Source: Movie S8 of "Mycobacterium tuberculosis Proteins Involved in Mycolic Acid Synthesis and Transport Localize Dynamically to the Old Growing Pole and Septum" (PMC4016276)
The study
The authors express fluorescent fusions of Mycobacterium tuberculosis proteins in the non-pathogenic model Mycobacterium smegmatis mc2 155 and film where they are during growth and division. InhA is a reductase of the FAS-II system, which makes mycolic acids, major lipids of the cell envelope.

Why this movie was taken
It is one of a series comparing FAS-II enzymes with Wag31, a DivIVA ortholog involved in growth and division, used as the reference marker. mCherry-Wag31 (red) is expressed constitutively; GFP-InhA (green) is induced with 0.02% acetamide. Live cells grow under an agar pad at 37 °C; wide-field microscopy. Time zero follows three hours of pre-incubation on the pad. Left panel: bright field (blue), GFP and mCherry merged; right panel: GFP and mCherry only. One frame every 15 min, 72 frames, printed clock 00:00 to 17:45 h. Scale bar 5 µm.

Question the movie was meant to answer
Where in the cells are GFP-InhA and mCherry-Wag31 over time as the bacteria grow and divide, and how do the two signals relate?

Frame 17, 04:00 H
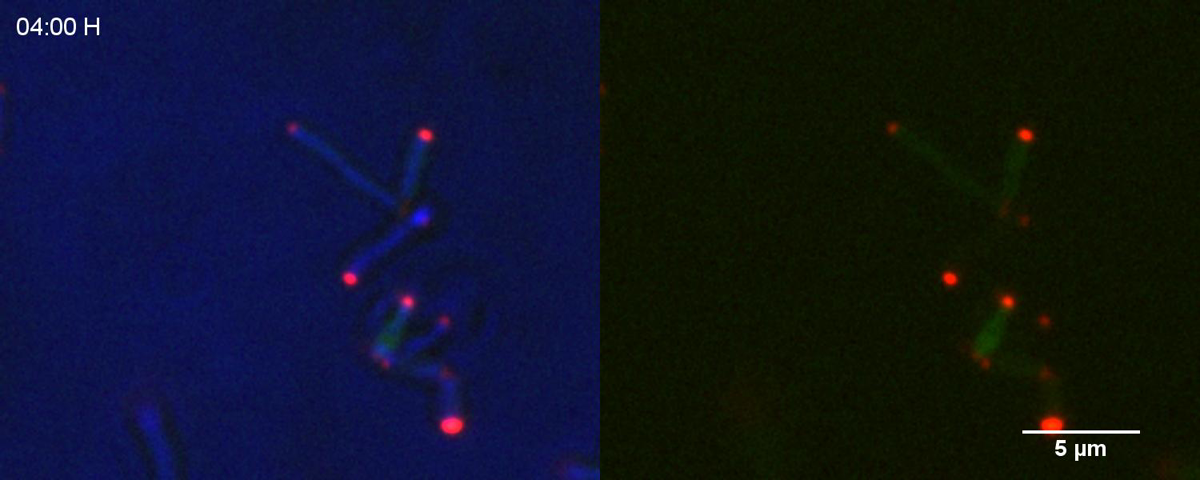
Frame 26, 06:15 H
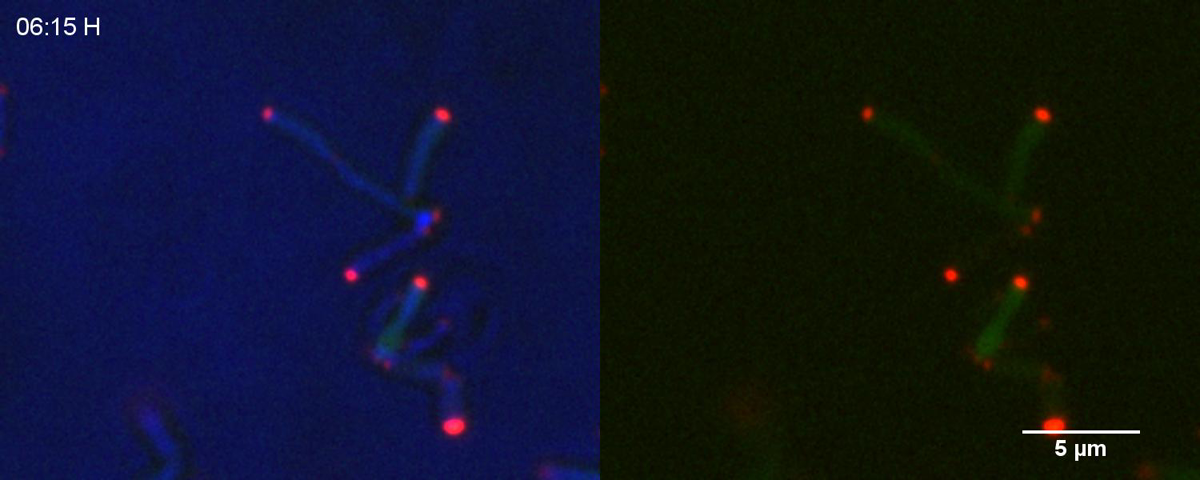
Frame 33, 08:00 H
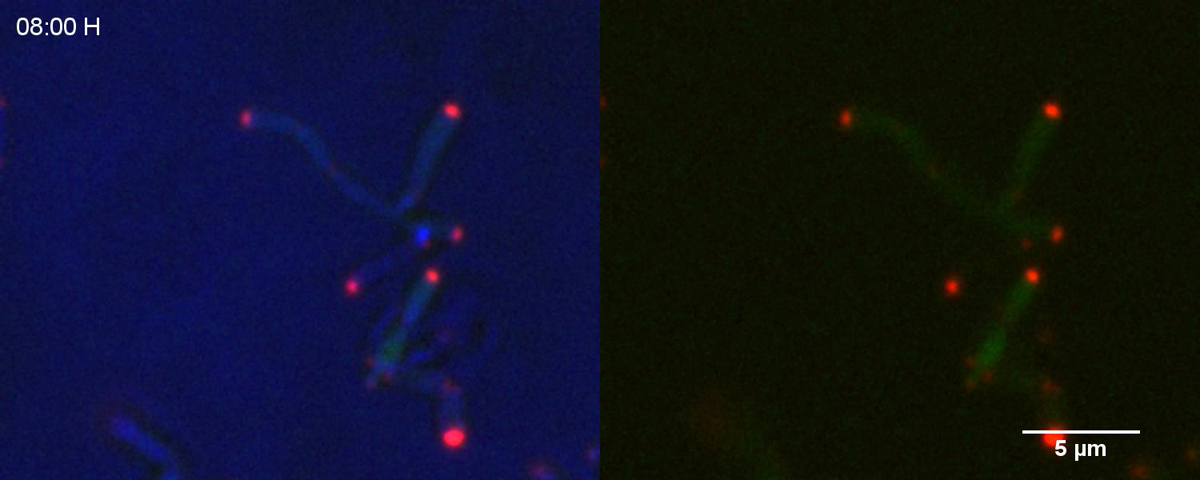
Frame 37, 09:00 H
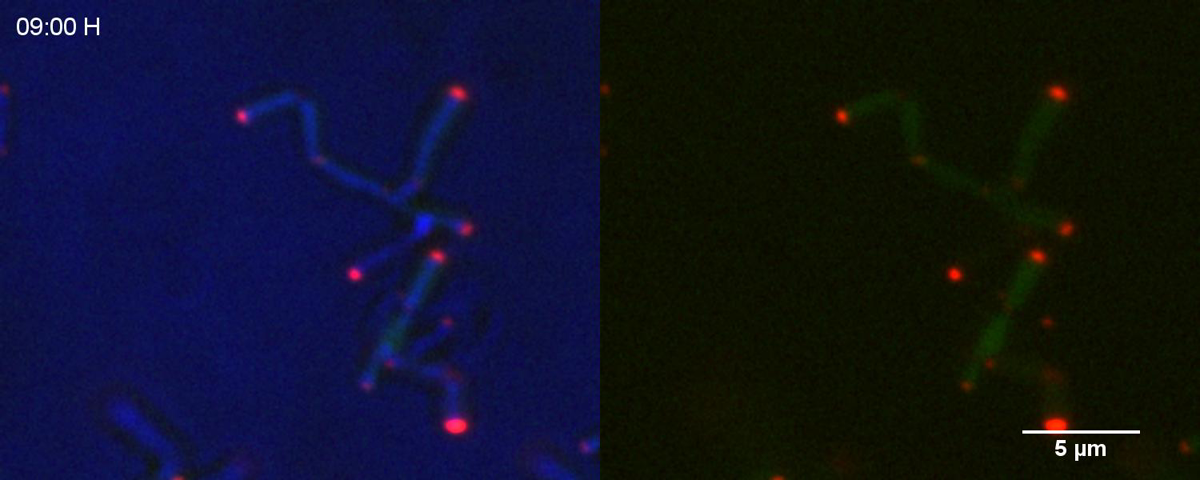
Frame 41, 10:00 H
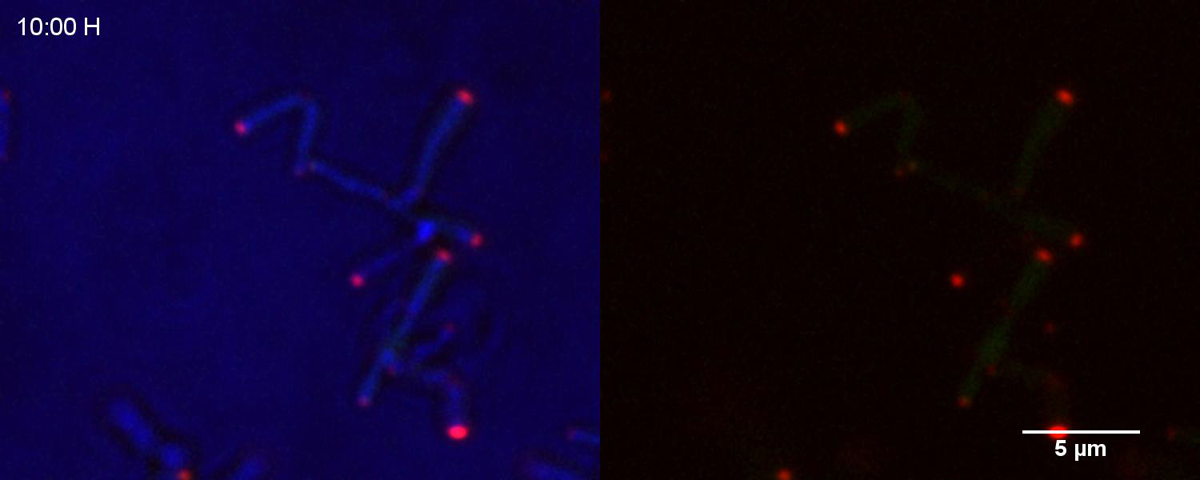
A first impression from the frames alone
The first clear GFP-InhA focus forms in a dimmer cell, not in the cell with the most diffuse enzyme. Frames: the InhA-rich cell has the brightest diffuse GFP from about 03:00 to 09:00 with no focus, yet the first distinct focus appears near 11:30 in the visibly dimmer outer daughter. A focus appears near the InhA-rich lineage only around 13:45 to 14:15. Inference: focus formation is not set by concentration alone; a local cue such as curvature, a division site, pole age or cell state may nucleate it. This argues against the simplest overexpression-threshold aggregation, though stochastic nucleation remains possible.

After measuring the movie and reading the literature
First enzyme spot forms in a dimmer cell
In one small bacterial colony, the first lasting bright spot of a tagged lipid-making enzyme grew at a freshly made cell end in a slightly dimmer cell, while one once much brighter cell showed no lasting spot for hours; this is one event, and its cause was not tested.

What could not be tested comes first. There are no z-stacks, dose series or other S8 colonies here, so neither a concentration threshold nor any local cue can be settled. The order 'dim before bright' rests on one first focus and one rich lineage, and 0 of 3 other movies opened can test it.

The observation holds in its main line. The lower cell carried about 34 grey levels of diffuse GFP-InhA at 04:00-05:00 against 10 in the upper cell. It then fell to 22-26 while the upper lineage rose to 19. When the first lasting focus appeared at 11:15-11:30, its cell was only 10-20% dimmer. The stronger fact is that the rich cell had earlier stood 1.8 times higher, and in-plane synthetic foci were recovered there in 10 of 10 frames.

Three results count against a clean reading. A weaker spot at the inner daughter's new pole came earlier, from frame 36. A known focus in the lower cluster vanished for three frames and came back, so focal plane can hide one. And the rich cell divided without gaining a lasting focus, so a new pole is not enough.

Counting the whole field gives four lasting foci. Three are in the upper lineage and one is in the lower cluster, where its owner is unclear. Two of four are clearly at new poles. Diffuse levels at onset, usable for three, span 16-24: this neither proves nor excludes a noisy threshold. In Movie S3, GFP-InhA foci again start at septal or new poles, and one tracked focus is 11-21 times above a barely visible diffuse pool. GFP alone is bright and diffuse. I therefore favour pole-biased clustering with slow growth, at about even odds; random nucleation and delayed aggregation remain open.

The paper already states the main conclusion by another route: focus frequency does not follow expression across fusions, and InhA foci are first seen at septal poles. Fig 6 supports GFP-InhA activity, which does not show that these particular foci are active. Random cluster onset without a change in mean level is known for E. coli EI, and a local chaperone places aggregates in M. smegmatis. What is left is a single within-colony illustration of a known point.

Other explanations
1. Random nucleation with slow growth, biased to poles: not separable from the best explanation; about 0.2 as sole cause. For: rich-cell divisions without foci; n = 1. Against: recurrent septal/new-pole origin in S3 and in the paper's text.
2. Delayed aggregation of a maturing fusion: 0.2. For: near-steady growth for 5 h, little Wag31 overlap. Against: paper's InhA activity and foci-splitting arguments, which do not test these foci. Only an instantaneous threshold is disfavoured.
3. Hidden focus in the rich cell (off-plane): 0.2 as the main reason. For: frames 67-69. Against: injected in-plane foci always recovered.
4. Thickness or overlap makes the rich cell look bright: 0.1 as the main reason. Against: core and width-integrated signals agree (34 vs 10; 496 vs 130).

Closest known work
Nearest: PMC4016276, the source (opened). Same: foci not set by expression level, septal-pole origin. Differs: compares fusions, not cells of one strain.
PMC5776091 (opened, passages): E. coli EI clusters form from dispersed molecules at random times, mean intensity changing little. Same: onset without a rise in level. Differs: protein, organism, no new-pole bias in the passages read.
PMC6787098 (opened, passages): HspX directs misfolded aggregates to poles in M. smegmatis; SepF-HspX redirects them. Same: a local factor sets the site, and a polar focus can be an aggregate. Differs: model misfolded protein.
PMC6978421 (abstract only): new poles have a variable lag before fast growth.
Left as new: only a within-colony comparison of diffuse level and onset, n = 1.

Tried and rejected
Background shifts (median 1-20) were subtracted; frames 41-42 were left out of the count, and neither was used for diffuse levels. No repeated frames were flagged. Red bleed (about 5%, from a Wag31 spot in a cell without visible GFP) explains neither the main focus nor the inner-daughter spot, but does remove the rich cell's pole spot from the count. Saturation begins only at frame 63. Lower focus could not be assigned to a cell. Brightness was not compared between movies, only ratios within a frame. The bright crowded cells at the lower edges gave no track of 3 frames or more, but they overlap and are cut by the frame, so they were not used as evidence.

